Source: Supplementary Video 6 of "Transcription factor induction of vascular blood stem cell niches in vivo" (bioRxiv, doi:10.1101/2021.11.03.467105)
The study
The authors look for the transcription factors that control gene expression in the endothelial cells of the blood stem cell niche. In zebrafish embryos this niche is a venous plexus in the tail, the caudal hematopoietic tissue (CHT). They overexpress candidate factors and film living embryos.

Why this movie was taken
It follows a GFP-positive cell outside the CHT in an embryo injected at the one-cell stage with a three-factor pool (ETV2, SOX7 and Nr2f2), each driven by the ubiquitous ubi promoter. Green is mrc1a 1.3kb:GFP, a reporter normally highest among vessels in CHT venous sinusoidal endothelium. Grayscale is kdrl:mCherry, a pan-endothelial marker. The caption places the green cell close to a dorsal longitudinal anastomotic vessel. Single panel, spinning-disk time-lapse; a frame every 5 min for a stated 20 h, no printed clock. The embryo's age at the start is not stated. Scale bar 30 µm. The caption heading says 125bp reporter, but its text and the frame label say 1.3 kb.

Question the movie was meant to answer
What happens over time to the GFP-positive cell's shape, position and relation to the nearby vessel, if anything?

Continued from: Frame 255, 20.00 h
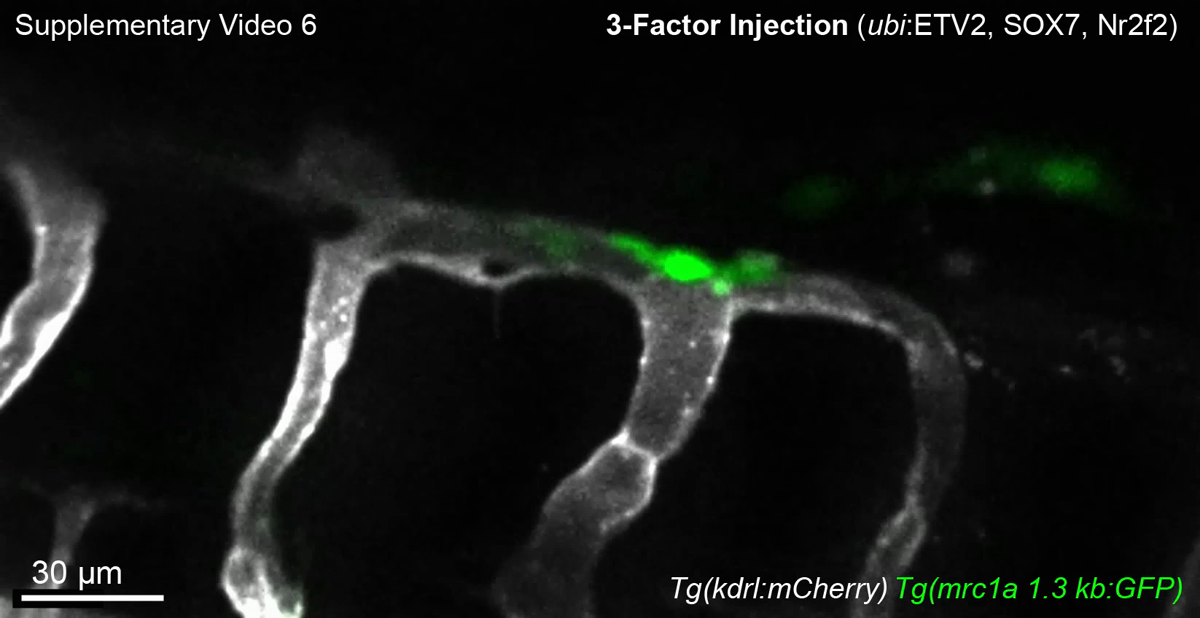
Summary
Endothelial cells join intersegmental vessels along the back as the DLAV, then keep some connections and remove others. In this embryo, a cell strongly expressing the mrc1a reporter starts as a smooth oval about 24 µm long with a dim interior, against or over the DLAV. By 3.31 h GFP strands cross that interior and a short process extends. The process lengthens to about 17 µm by 5.83 h, then partly withdraws. By 10.87 h GFP follows both DLAV walls, and by 13.39 h the cell is flattened and about 47 µm long. Its thick body then shifts about 15 µm along the vessel by 15.20 h, while its ends barely move. It shortens to about 36 µm by 20.00 h, still on the DLAV, as mobile kdrl:mCherry-positive bodies at its trailing end acquire GFP.

The host network simplifies meanwhile: a thin DLAV strand beads from 12.1 h and fragments by 13.1 h, and a side branch's thread snaps at about 15.8 h and retracts. That the injected factors drove the cell's behaviour is plausible, since Etv2 alone can turn zebrafish muscle fibres into vessel cells through vacuolated, process-bearing stages (PMC3708712), but this movie has no control for it.

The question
The movie answers most of this. Shape change is clear: the rounded cell (0.00 h) extends and withdraws a process, spreads over the vessel (10.87 h), flattens and elongates (13.39 and 15.20 h), then partly shortens (20.00 h). Position is also clear: the cell never leaves the DLAV, but its body shifts along it to the intersegmental junction, mainly after 14.3 h. Its relation to the vessel changes from a bulging body to one closely fitted along the wall. The cell itself shows almost no kdrl:mCherry. Early on the vessel's mCherry continues beneath it, but by 13–15 h the host's upper wall is missing along the cell and returns where the cell withdraws. This favours the cell forming part of the wall, as the caption states. A single projected view does not prove it, or show whether the cell faces the lumen.

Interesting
First, two connections are lost differently. The thin strand beads and scatters, suggesting endothelial death, whereas the side branch's thread snaps near one end and recoils about 13 µm within 5 min, suggesting tension. I am confident of the difference, less of the causes. A caspase reporter, a flow marker and laser cutting of threads would test them.

Second, the cell's thick body moves while its ends stay nearly fixed. This could be nuclear translocation within an anchored cell; moderate confidence, because the nucleus is unlabelled. A nuclear marker, with a junction marker such as VE-cadherin and optical cross-sections, would test this and integration together.

Third, mobile bodies carry GFP only after gathering at the cell's trailing end (from about 15.5 h), and one stays on the trailing lump to 20.00 h. Scavengers may be trimming the cell as it settles; confidence is low, because shed fragments would look similar. A macrophage marker such as mpeg1 would test this.

Fourth, diffuse GFP-positive patches lie dorsal to the vessels without obvious kdrl:mCherry (from about 0.2 h to 20.00 h), and the most prominent lengthens and shifts relative to them. Other cells away from vessels may have activated the enhancer without endothelial behaviour. Confidence is low, since they may be out of focus or different cells at different times. Tagged factors, uninjected controls and muscle markers would test this.

